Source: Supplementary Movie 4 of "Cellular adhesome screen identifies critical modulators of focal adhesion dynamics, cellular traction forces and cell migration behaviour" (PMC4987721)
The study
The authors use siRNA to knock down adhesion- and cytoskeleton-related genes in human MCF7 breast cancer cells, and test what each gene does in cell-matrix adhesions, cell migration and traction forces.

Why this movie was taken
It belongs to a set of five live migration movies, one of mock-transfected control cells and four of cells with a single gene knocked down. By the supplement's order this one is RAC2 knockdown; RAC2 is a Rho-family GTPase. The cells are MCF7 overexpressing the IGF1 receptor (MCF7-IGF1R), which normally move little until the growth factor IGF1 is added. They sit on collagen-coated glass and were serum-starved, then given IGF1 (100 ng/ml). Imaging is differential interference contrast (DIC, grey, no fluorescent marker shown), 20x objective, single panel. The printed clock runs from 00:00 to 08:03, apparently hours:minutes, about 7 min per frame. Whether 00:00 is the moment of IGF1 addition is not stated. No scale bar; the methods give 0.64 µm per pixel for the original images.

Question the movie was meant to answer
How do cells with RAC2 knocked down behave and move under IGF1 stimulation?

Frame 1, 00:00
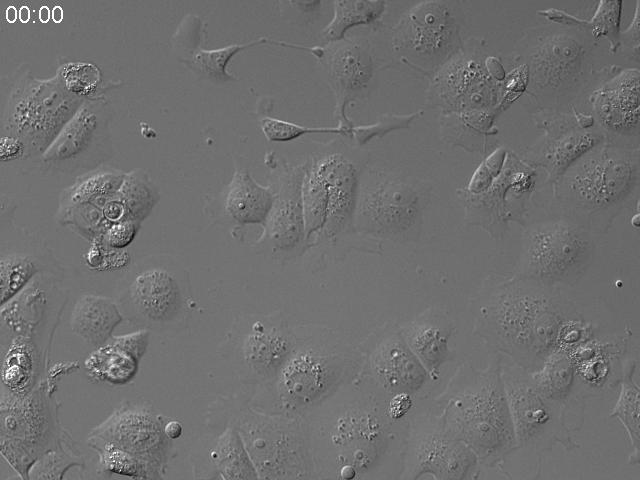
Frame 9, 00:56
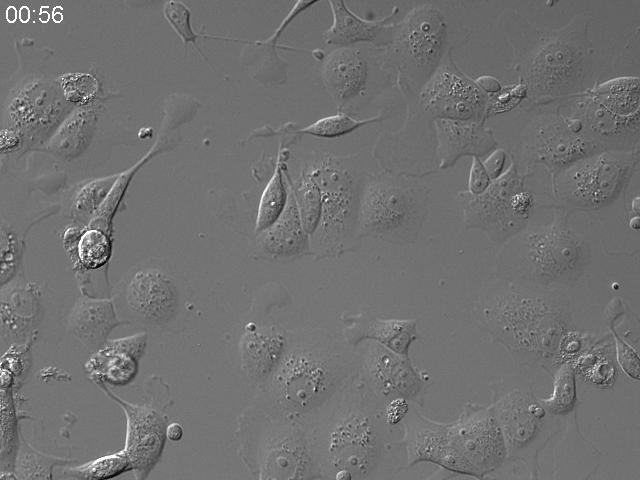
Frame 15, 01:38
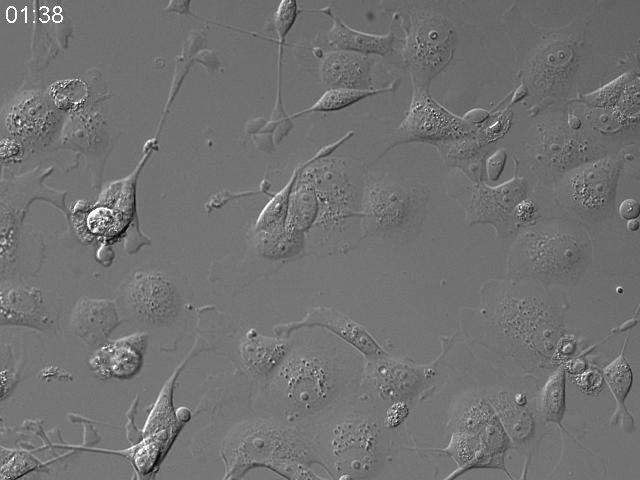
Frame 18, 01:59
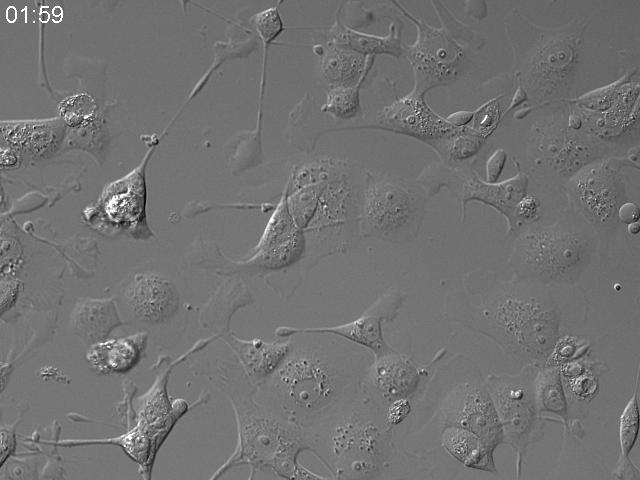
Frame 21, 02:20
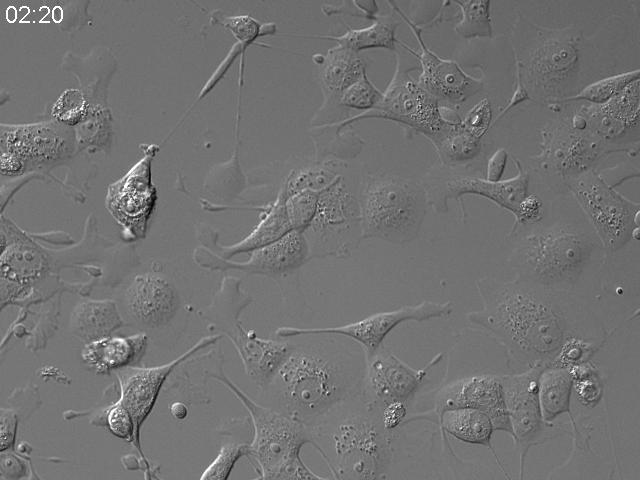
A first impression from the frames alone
Possible cell-in-cell (entosis-like) structure in the clump. At 00:00 the left-hand cluster already holds a round body surrounded by a smooth ring. From 00:49 a sharply outlined granular sphere lies within or on the other cells. From about 04:19 to 07:28 a round body with a crisp rim and a crescent-like border travels with the living host, while the host spreads and changes shape. By 07:49-08:03 its interior is coarse and lumpy and its outline less clean. The notes call this part of the clump 'possibly dying'. MCF7 cells are known to undergo entosis, in which one cell enters another through E-cadherin contacts and Rho/ROCK contractility and is often degraded; starvation and mitotic rounding have been reported as triggers. Engulfment followed by degradation is my inference. A dying cell resting on its neighbours would look similar in DIC, and it is not certain that the same sphere persists throughout.

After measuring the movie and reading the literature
The round cell may be host, not prey
One cell in the clump probably carries a small round body in an internal vacuole, and the conspicuous sphere that the first reader took for the swallowed cell looks more like the cell that did the swallowing, although this single-plane movie cannot prove it.

What would settle this, z-sections or membrane labels, does not exist for this movie, and two substitutes failed. The share of the sphere's outline bordering flat background does not show exposure, because a nucleus inside a flat cell scores the same. The sphere's convex shading does not either, because an enclosed body in another movie is also convex. What follows is therefore one cell, read mainly by eye.

At 00:00 a granular body about 11.5 µm wide lies inside a smooth ring. In frames 1-4 the ring is shaded opposite to ordinary cell edges (30-50, against a 99th percentile of 25 at random places), as a fluid-filled vacuole would be. Frames 5-6 are mixed, and none of 9 later frames shows the reversed rim.

By 00:28-00:35 the ring lies inside the oval outline of a granular cell, which at 00:42 has rounded into the sphere. At 01:03 the sphere also shows a disc with a nucleolus. In frames 33-36 a small cell in the clump again has two compartments, a ringed body and a nucleolus-bearing disc. I infer that the sphere carries the ringed body and is a host, not a victim. Whether it is itself sunk in a neighbour is untested.

From about 07:00 smooth cytoplasm widens around a still visible ring, and the sphere flattens. The first reader's 'less clean outline' is better read as spreading. Degradation was not shown.

The ring is ambiguous in frames 11-21 and lost in 23-29, so persistence of one cell is only somewhat likely (60%). Entry was not seen: entosis and uptake of an apoptotic body are both open.

One of four other movies has a clear example, in a PPP1R12B-knockdown cell. The mock, HIPK3 and TPM1 movies gave none that is clear, but few frames were viewed. No frequency or RAC2 effect is claimed; the automatic count failed.

The source paper's migration text, Figure 4 and Figures S3-S4 report only speeds, tracks and adhesions. The nearest paper opened, PMC5624876, already describes 1.5-2% cell-in-cell structures in adherent MCF7 and an outer cell that rounds and flattens again; PMC5505699 shows mitotic entry in the same line. This is an ordinary event for the cell line, with host and prey probably reversed in the original reading.

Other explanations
1. The first reader's version (sphere internalised and digested by a spread host), including cell-in-cell-in-cell: 20%. For: frames 49-60 show no free edge; convex shading is also seen for an enclosed body. Against: own ring and nucleolus-like disc; it spreads at the end rather than shrinking.
2. Dying cell resting on neighbours, the ring being its own vacuole or bleb: 15%. For: debris adheres to the clump. Against: granular body inside the ring; nucleolus-like disc retained; late spreading.
3. Body trapped between overlapping cells: 15% for frames 1-4. For: the clump is multilayered. Against: it lies inside one oval outline in frames 5-10.
4. Mitotic rounding: 5%. Against: nucleolus visible at frame 10, no division seen.
5. Unrelated bodies before and after frames 23-29: 35-40%, concerning continuity only; compatible with the others.
6. RAC2-specific effect: unsupported; n is one cell, and the clearest example is in the PPP1R12B movie.

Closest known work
Nearest, opened: PMC5624876 (passages). Adherent MCF7 and A431, 1.5-2% entosis; 13 MCF7 events followed, 9 degraded and 4 exited; outer cell flat, then rounded, then flat again with debris visible. Same: cell line, adherent culture, outer-cell shape cycle. Differs: there electron microscopy proves enclosure; here IGF1R overexpression, siRNA and IGF1, no entry or membrane evidence. Nothing is left as new beyond one unproven example.
PMC5505699 (opened): mitosis-driven entosis in adherent MCF7. Same cell line and structure; no entering or dividing inner cell is seen here.
PMC12524069 (opened): MCF7 entosis and MEK inhibitors; states MCF7 entosis occurs under matrix deprivation, unlike the adherent culture here.
Not opened, abstracts only: PMC9402552 (glucose deprivation and MCF7 entosis); PMC7563411, PMC10907354 (entotic vacuole and crescent nucleus).

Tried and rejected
Ring detector (template matching, six radii, 70 frames of five movies): about 50-130 peaks per frame and no hit on the plain ring in frames 1-3; counts discarded.
Free-perimeter test: failed its negative control, a nucleus inside a flat cell scoring 19-29%, although an enclosed body and a vacuole scored 0 and a rounded cell 10-24%. It was taken as support in my first version and is withdrawn.
Convex edge of the sphere: real against the null, but an enclosed body is convex too, so withdrawn as evidence for an exposed sphere.
Rim polarity: kept for frames 1-4 only, as frames 5-6 have competing opposite-sign fits and 9 of 9 later frames are negative. Centres and sizes were set by hand.

